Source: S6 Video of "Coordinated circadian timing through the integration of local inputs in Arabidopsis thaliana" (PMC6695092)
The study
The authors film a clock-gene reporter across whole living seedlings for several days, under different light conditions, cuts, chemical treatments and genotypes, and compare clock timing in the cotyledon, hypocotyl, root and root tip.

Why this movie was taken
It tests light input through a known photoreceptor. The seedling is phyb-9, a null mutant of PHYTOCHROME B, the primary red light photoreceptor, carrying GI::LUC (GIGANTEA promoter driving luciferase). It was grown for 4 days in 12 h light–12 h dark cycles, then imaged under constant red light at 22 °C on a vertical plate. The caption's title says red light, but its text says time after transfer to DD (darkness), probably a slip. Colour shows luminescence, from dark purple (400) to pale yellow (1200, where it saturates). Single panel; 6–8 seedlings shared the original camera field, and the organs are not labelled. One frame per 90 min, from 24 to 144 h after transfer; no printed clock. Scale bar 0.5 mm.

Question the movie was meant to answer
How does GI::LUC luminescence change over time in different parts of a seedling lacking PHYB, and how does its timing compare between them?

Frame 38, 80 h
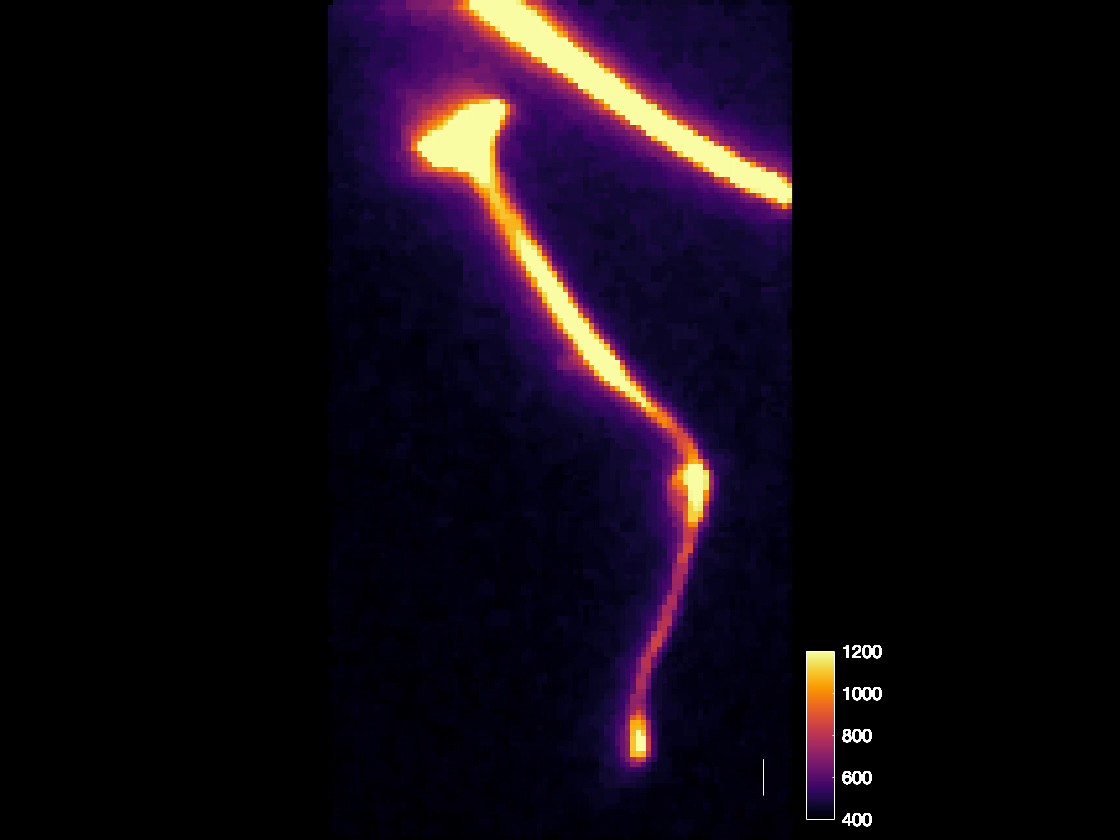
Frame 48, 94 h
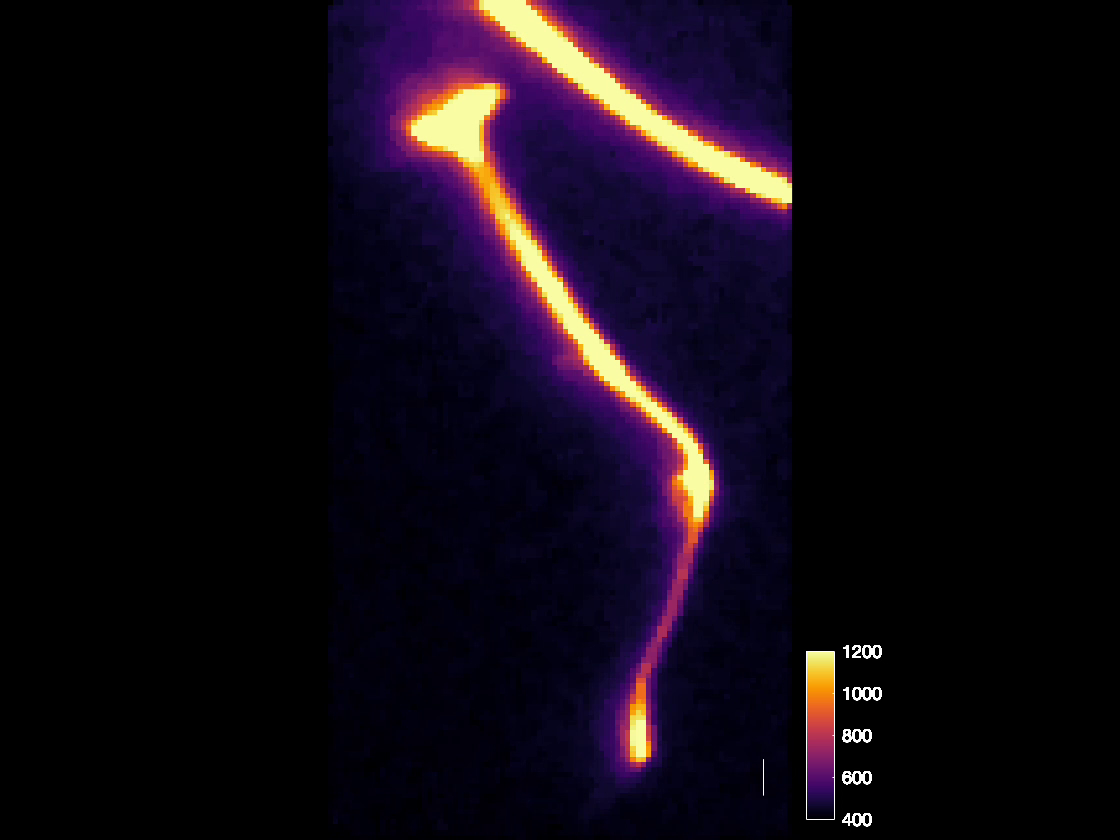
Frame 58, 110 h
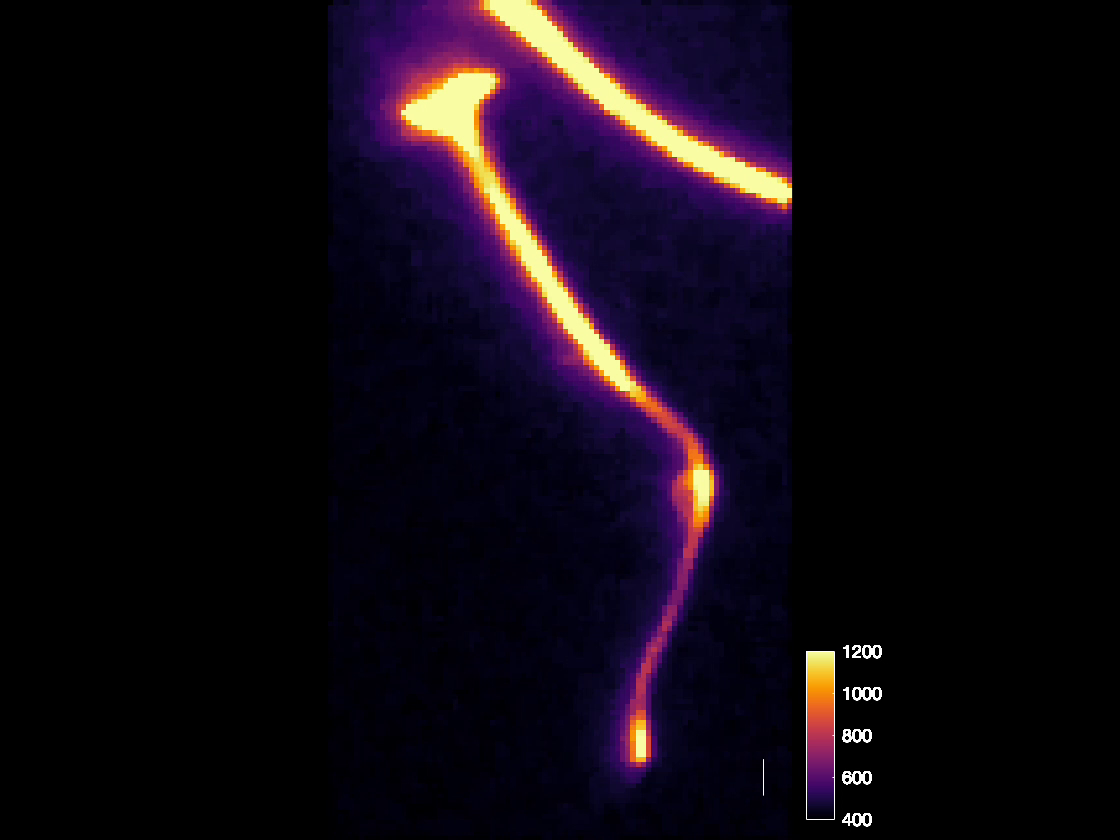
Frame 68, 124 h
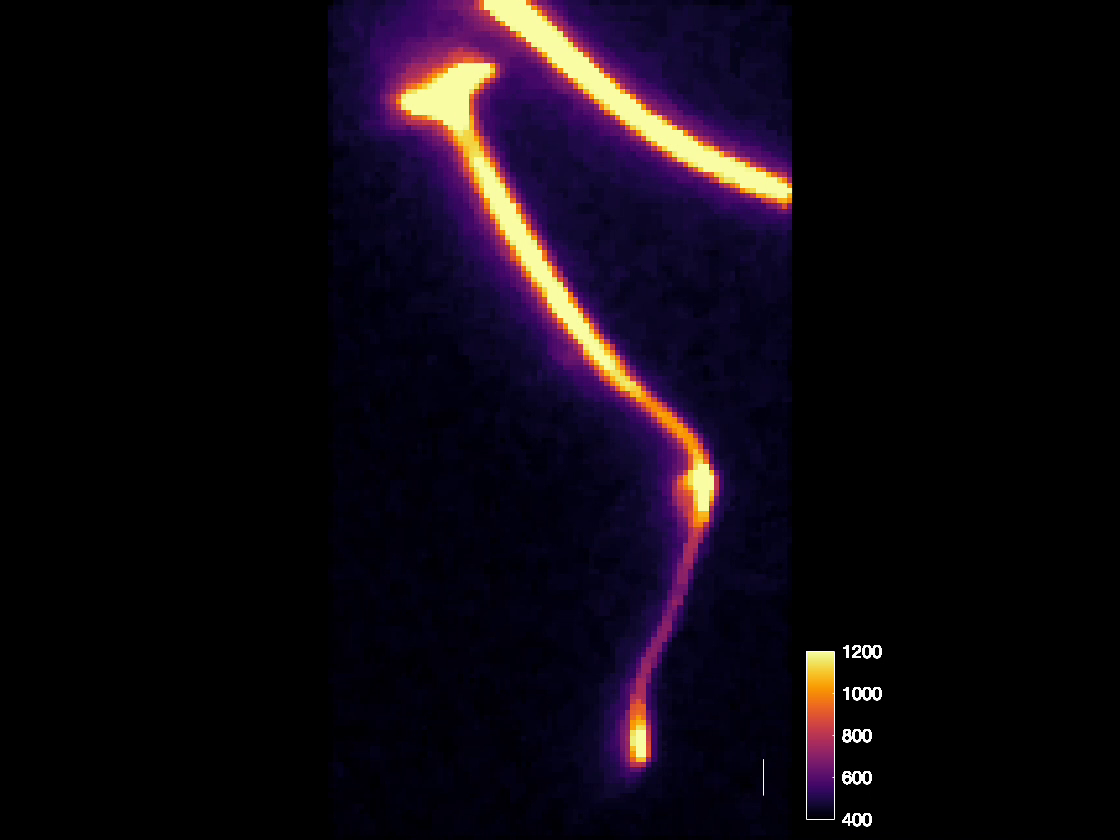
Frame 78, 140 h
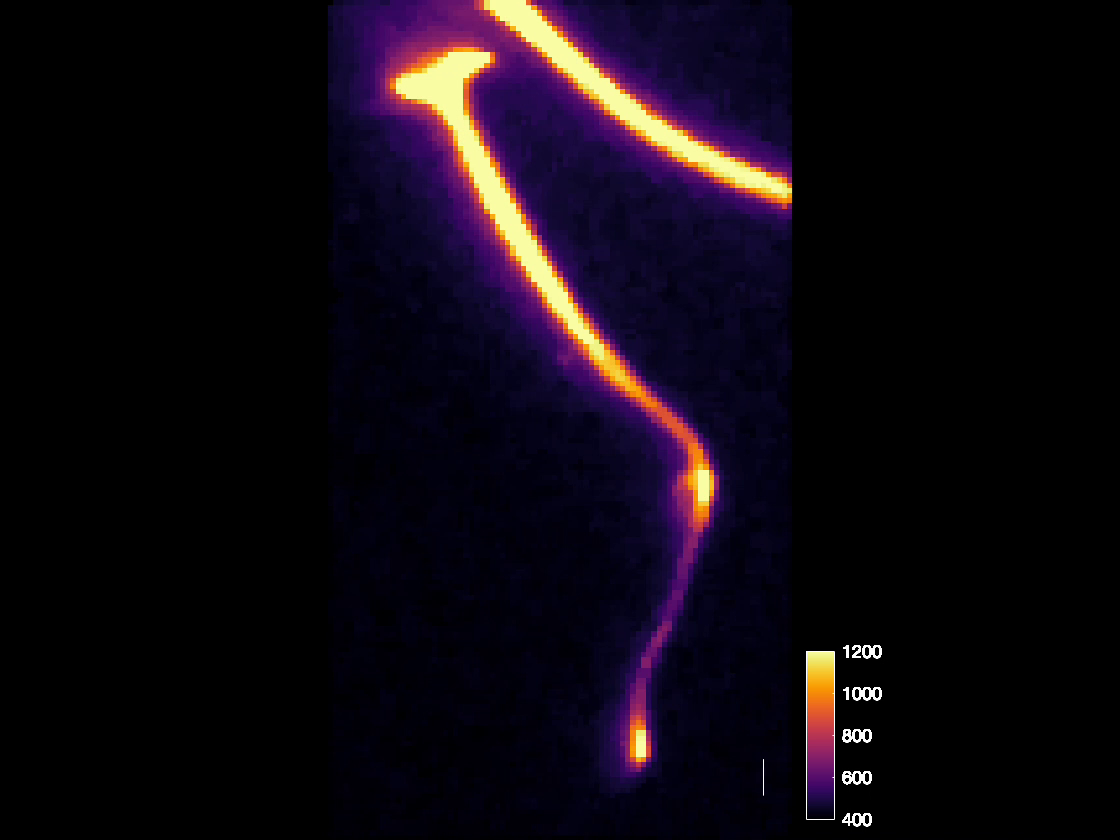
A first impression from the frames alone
Upper and basal hypocotyl clocks may stop drifting and hold near opposite phases after about 80 h. Seen: the same arrangement returns about every 30 h. The shaft is high and the base low at 80–86, 110–116 and 136–144 h; the base is brighter and the upper shaft weaker at 92–99 and 124–129 h. From the notes, upper lows (27, 50, 70–73, 94–98, 124–128 h) and basal lows (27, about 55, 84, 112–114 h) give a basal lag growing from 0 to about 6, 12–13 and 17 h. The last pattern then nearly repeats. Inference: free clocks of 24–25 h and 28–30 h should keep slipping by 4–5 h per cycle, roughly 9 h between 80 and 140 h. Instead the upper interval appears to lengthen toward the basal one, as if the domains had become phase-locked nearly out of phase. This departs from the summary's picture of continued drift. Alternatives are non-stationary period after release from light–dark cycles, competition for luciferin, or mistimed saturated peaks. Known: Arabidopsis clocks couple locally but weakly; stable near-antiphase within one hypocotyl is not given in the background.

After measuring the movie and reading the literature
No good evidence that stem clocks lock
In one seedling lacking phytochrome B the lower stem glows with a clear roughly 30-hour rhythm, but the upper stem's late rhythm is too faint, and follows a sudden stem movement, to show that the two hold near opposite phases; what timing can be read drifts instead.

The first reader proposed that the upper and lower parts of one phyb-9 hypocotyl stop drifting after about 80 h and hold near opposite phases. The decisive tests, raw traces from siblings, a longer record and a cut, cannot be run here. Those that could be run do not support the proposal, in one seedling.

The lower stem is clear. GI::LUC just above the bright node peaks near 37, 66, 96 and 129 h, far beyond slow random noise. The upper stem is not. Its centre exceeds the display ceiling after about 60 h, so it had to be timed from the glow beside the stem, where the late rhythm is only about 5%. One region (s 160-225) beats slow noise from 61.5 h onward (p=0.007), but the next region does not (p=0.215), and from 78-84 h every upper region is borderline or worse.

Taking its timing at face value, the upper shaft has troughs near 72, 102 and 126 h, not the 94-98 h read by eye. The base then lags by 0, about 4, 9-10 and 12 h. A local phase estimate pauses near 10 h from 84 to 102 h and climbs to about 15 h at 132 h; sliding correlation gives 9 to 12 h, flat in its last two windows. From 60 h, drift beats a fixed lag in two of three upper regions (p=0.008-0.03), but from 81-84 h a fixed lag is not rejected. So locking is unsupported and disfavoured, not excluded. The repeated look of the pictures is expected when a strong base rhythm sits beside a nearly steady shaft (inference).

An artefact also matters. Between 54 and 55.5 h the upper shaft brightens 40-70% in one frame and shifts 2-3 pixels sideways, while the base does not brighten. I infer movement or an optical change; it makes early upper timing unreliable and may shape what follows.

None of three wild-type movies shows near-opposite halves, and the second seedling in this movie gave no consistent rhythm. There is no other phyb-9 movie.

The source paper gives organ-level phyb-9 periods (Fig 6D-E) and a phase plot limited to the basal ~1 mm (Fig 6F). S16A shows widely spread final hypocotyl peaks. Related papers, in the passages read, describe no opposite-phase hypocotyl halves.

Verdict: a real base rhythm, a faint and doubtful upper one, and no sound evidence of locking. What remains is a one-seedling hint that the hypocotyl may not be a single clock unit; cause untested.

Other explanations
1. No reliable late upper clock signal; a transient after movement or optical change plus slow noise, about 40%. For: one-frame jump with sideways shift at 55.5 h; s 225-290 never beats red noise, other bands only p=0.05-0.12 from 78-84 h; second seedling's shaft shows no consistent rhythm. Against: s 160-225 p=0.007 from 61.5 h; extrema stable to detrending, though the bands share any movement.
2. Real locking near antiphase, about 7%. For: flat stretches and non-rejection in late windows. Against: full-window fit p=0.008-0.03 in two of three bands; lag 9.8 to 15.3 h between 102 and 132 h. Coupling of the kind the paper models pulls neighbours into the same phase (established knowledge).
3. Luciferin supply or stray glow, about 3%. Distant background was subtracted and extrema stayed; substrate supply cannot be tested.
Saturation and mistimed extrema are part of the best explanation, not a separate rival.

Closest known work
Nearest: PMC6695092 (source, opened in passages and figures): same movie; drifting phases and waves from period differences and local coupling; treats the phyb-9 hypocotyl as one organ. Left as new: at most an unproven hint, in 1 seedling, of timing differences within that hypocotyl.
PMC8935279 (passages opened): reuses phyb-9 red-light data and models loss of period differences and waves; no within-hypocotyl split in passages read.
PMC5988422 (passages opened): single-cell rhythms; hypocotyl and cotyledon the most synchronised; differs in reporter and genotype.
PMC4759822 (abstract only): several stable phase waves in mouse SCN; a concept relative only.
Five searches returned no stable antiphase halves of one hypocotyl.

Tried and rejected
On-axis intensity: clipped. First fixed-lag test: base fit at grid edge; replaced by a check with wider grid, autocorrelated-noise bootstrap and controls, yet base curvature still hit the edge for starts of 72 h and later. Solutions near -18 h/30 h were set aside as at the search limit and contradicted by the extrema. Red-noise null for the upper rhythm came out borderline and lowered my confidence. Second seedling in frame: saturated, no usable rhythm. Background exposure check impossible, as it sits at the 400 floor. The spatial bootstrap SDs in a check do not include slow noise and are too small as true errors.

